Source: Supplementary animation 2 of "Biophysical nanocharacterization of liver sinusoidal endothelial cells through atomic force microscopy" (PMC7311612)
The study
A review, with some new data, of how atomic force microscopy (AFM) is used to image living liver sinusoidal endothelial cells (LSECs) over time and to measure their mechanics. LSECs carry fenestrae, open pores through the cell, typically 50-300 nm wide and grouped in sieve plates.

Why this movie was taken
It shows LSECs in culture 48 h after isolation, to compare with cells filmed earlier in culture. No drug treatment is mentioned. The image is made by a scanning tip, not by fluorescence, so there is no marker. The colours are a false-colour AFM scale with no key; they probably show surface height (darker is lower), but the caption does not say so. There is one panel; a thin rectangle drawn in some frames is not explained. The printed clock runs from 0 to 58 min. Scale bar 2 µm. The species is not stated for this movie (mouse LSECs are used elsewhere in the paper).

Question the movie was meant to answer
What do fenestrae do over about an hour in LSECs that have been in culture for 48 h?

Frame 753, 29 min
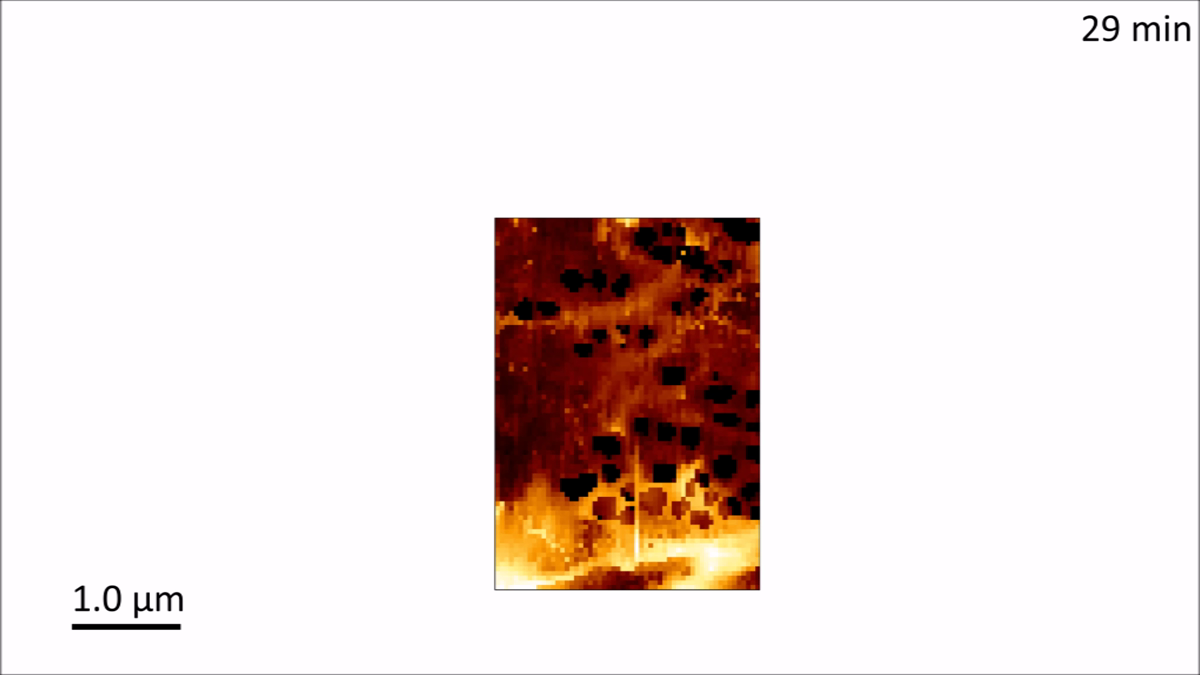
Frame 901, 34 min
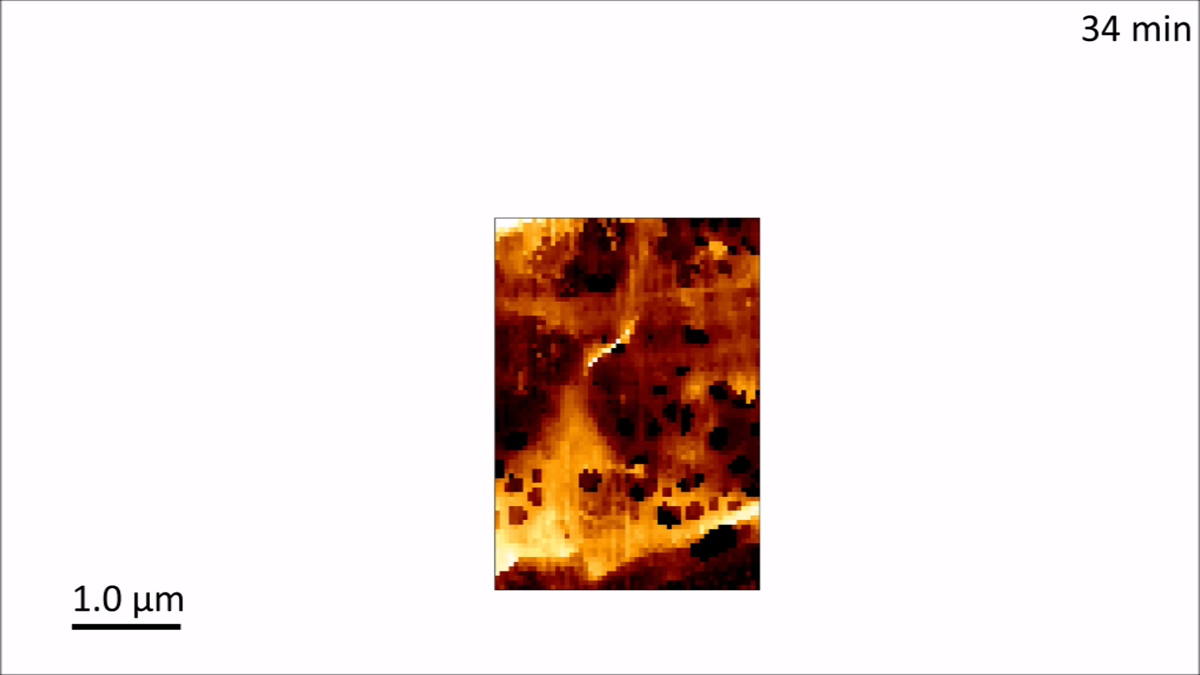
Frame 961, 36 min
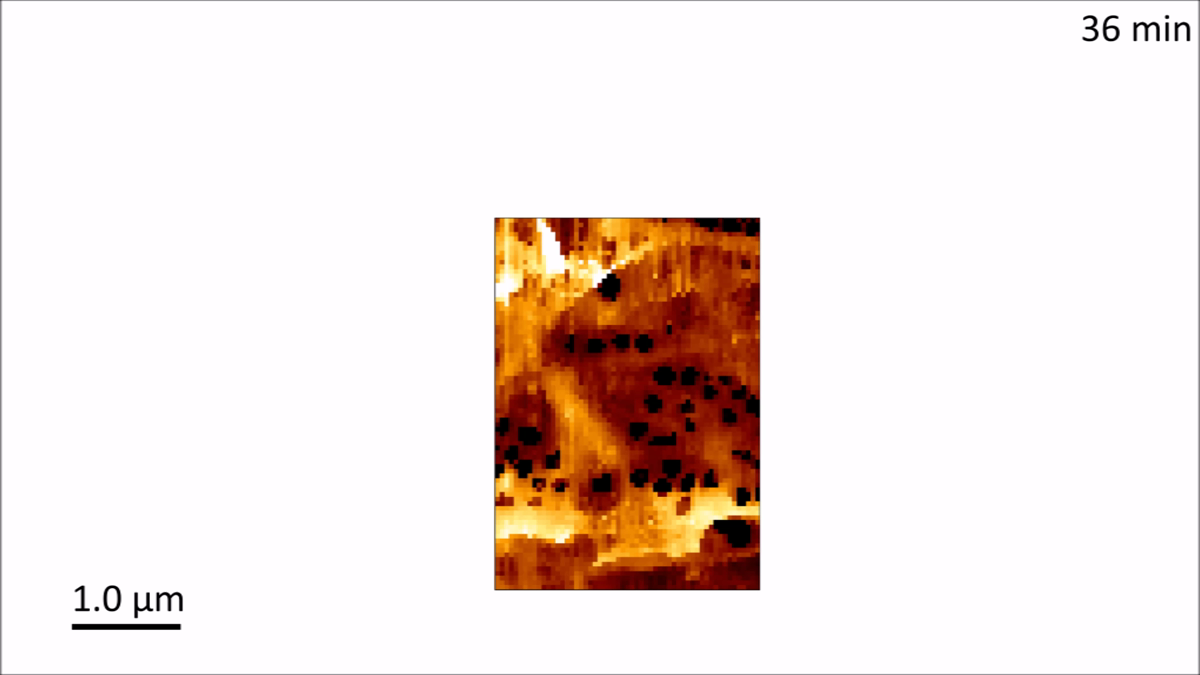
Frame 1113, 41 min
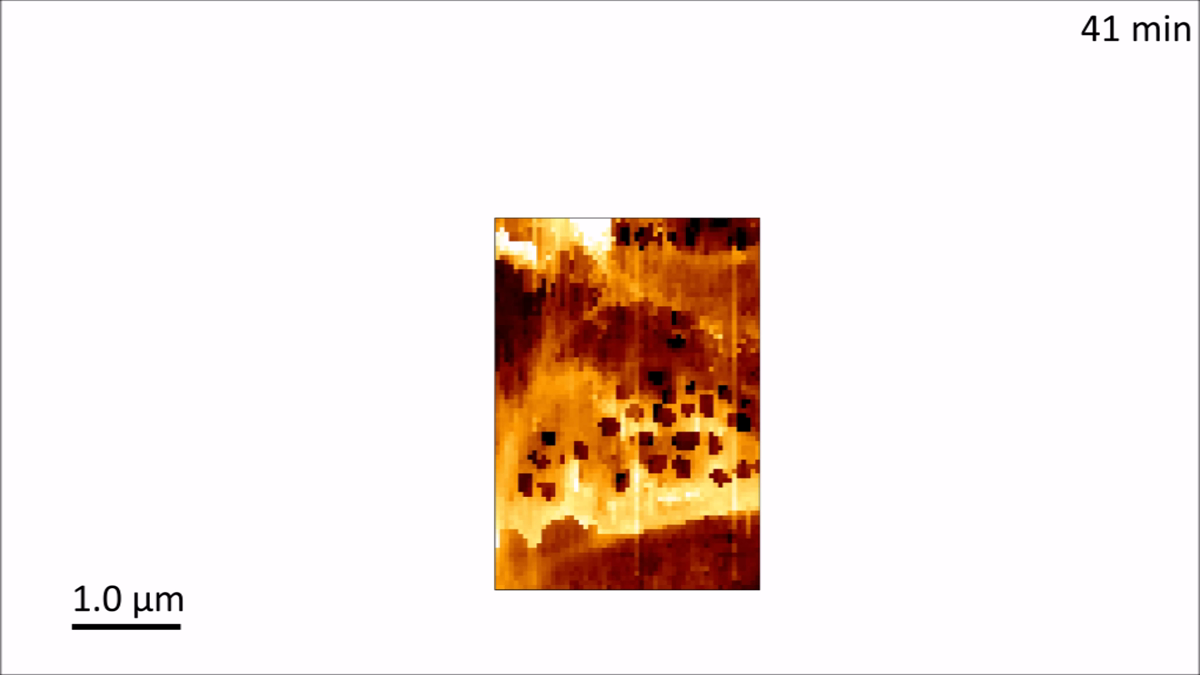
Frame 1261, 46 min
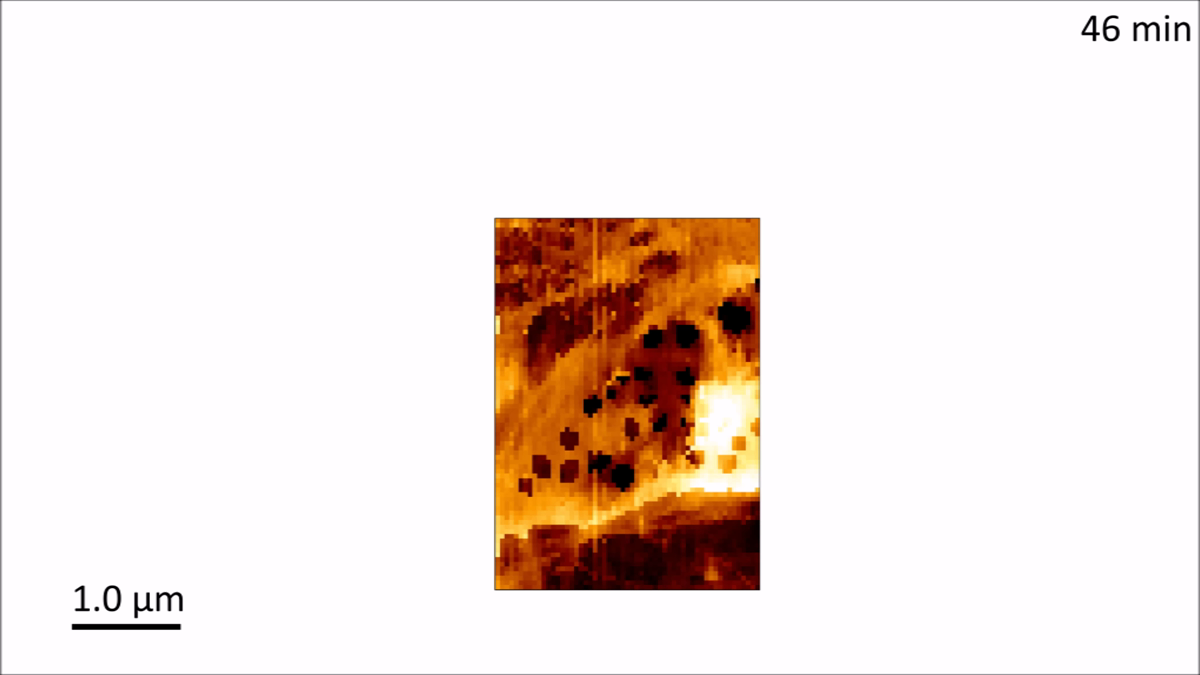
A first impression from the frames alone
A small plate forms a rosette: narrow pits in a ring around a centre. At 39-40 min about ten narrow pits lie in a round group under 1 µm across, mostly on a ring with one or two inside. The pits look narrower than those of the neighbouring plate scanned in the same minute, so tip wear alone would not explain the size difference. Two minutes earlier the group was an irregular cluster of deep pores, and by 41 min the ring has loosened. Fenestrae-forming centres, where pores are arranged around a focus, are known mainly from LSECs treated with actin drugs, and no drug is mentioned here. A spontaneous, short-lived relative of such a centre is one guess. A plate squeezed round by rising cytoplasm is another.

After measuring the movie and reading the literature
Pore cluster forms a ring in one scan
In one living liver endothelial cell, a small group of pores lay almost in a circle in one scan (of the three claimed), but they were mostly pores already seen as a loose cluster, and no new pores spread from a centre.

The decisive tests, actin imaging and raw height, cannot be run, and only one plate in one cell shows this. Within that limit I asked whether a sieve plate formed a rosette of new pores, as fenestrae-forming centres do.

The cluster is real: ten pits at 39 min and nine at 40 min, within about 0.6 µm, in single 1.4 min scans with pixels of about 43 nm.

The ring holds in one of the three scans from 38 to 40 min. At 38 and 39 min the positions are no more ring-like than random packing in the same outline (P 0.10-0.54 over all rules), though the test has moderate power. At 40 min they are: eight pits lie 218-300 nm from a fitted centre and one near it; P is 0.001 with one pit allowed inside, 0.03 with two, 0.05 with none, 0.18 with three, uncorrected. A position error of 0.4 pixel raises the two-inside value to about 0.06. Groups as ring-like as the 39 min one are common elsewhere, but none of 149 equally compact nine-pore groups matches the 40 min one. Patch shape alone therefore does not fully explain that scan, which counts against my preferred reading.

The rosette was not built from new pores. All ten pits at 39 min pair with pits at 38 min. Meanwhile the background between them brightened from 177 to 426 colour units, while the neighbouring plate stayed near 100, so this is local and not display scaling. Thickening cytoplasm is the likely cause, but colour as height is inferred. Mean pit diameter fell from 148 to 121 nm. In the same scan the difference from the neighbouring plate is about half a pixel and not significant (p 0.11 and 0.07), and raised pits of that plate at 41 min are not narrow (about 177 nm).

A forming centre should add pores. Here pits fall from ten to nine to about six while total pore area stays near 0.10-0.13 µm². Fusion and selective closure cannot be separated. No focus is visible at the centre beyond noise.

The source paper says forming and defenestration centres occur in its live cells, but does not link them to this movie, and none of its six figures shows this group. Forming centres and pore shrinkage under drugs were already filmed by AFM (PMC5554186).

Most likely a small plate was being covered by cytoplasm as its pores narrowed. A brief contraction ring remains possible at about one in ten.

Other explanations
(1) Tip access or coarse sampling makes pits look narrow. For: difference is about half a pixel and not significant; both plates widen together at 41 min, as a tip or scan change would give. Against: raised pits of the larger plate are wide. About 20%; concerns width, not the ring.
(2) Brief contraction towards a focus (a contracting sieve-plate ring or defenestration-centre-like state). For: 40 min ring is stronger than packing and rare elsewhere; hull area shrinks 0.242, 0.205, 0.182 µm²; pits fall 10, 9, 6. Against: one scan only; no focus beyond noise; pores are wide again at 41-42 min; fragile to 0.4 px error. About 12%.
(3) Spontaneous fenestrae-forming centre. For: such centres are reported without drugs, and new pores around them are small. Against: pore number falls, pores pre-exist, no rows, a pit sits near the centre. About 4%.
(4) Break-up by fusion versus selective closure with widening: 9 to about 6 pits at steady area; not separable at 1.4 min sampling. Remaining 9% is unexplained.

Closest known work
Nearest opened: PMC5554186 (passages): live AFM of LSECs, a forming centre after cytochalasin B moving with an expanding plate, and pores shrinking before closing after antimycin A. Same: cell type (murine LSECs there), method, narrowing. Left as new: one untreated plate with a one-scan ring of mostly pre-existing narrow pits. PMC7311612 (source, passages): spontaneous FFCs and DFCs asserted generally; this ring not described. PMC8473804 (passages): FFCs confirmed in live control cells; pore fusion listed under drugs. PMC9456121 (passages): new pores around FFCs are small; here pores are not new. PMC11556108 (passages): FFCs under cytochalasin B; load force can make pores appear merged. PMC12781066 (keywords): nothing on rings found. Not available: PMC24871, PMC101387; the Zapotoczny 2019 tracking paper was not found.

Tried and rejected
Global threshold segmentation was unusable and replaced by local half-depth segmentation; its automatic filters keep only 7 of the 9 hand-listed pits at 40 min, so the ring test uses hand-listed pits while the comparison groups are automatic and drawn from larger plates, not isolated patches. ESM 1 grid set approximately. 'Most ring-like groups are ordinary' was my first reading of the 40 min scan and is withdrawn for that scan. Central focus not found: non-pit centre vs ring 355 vs 356 at 39 min, 416 vs 400 (SD about 60) at 40 min. Whole-scan median pore size ranges 130-184 nm, so narrowing of this size is within normal variation of the measure. Pore area before 39 min depends on threshold.

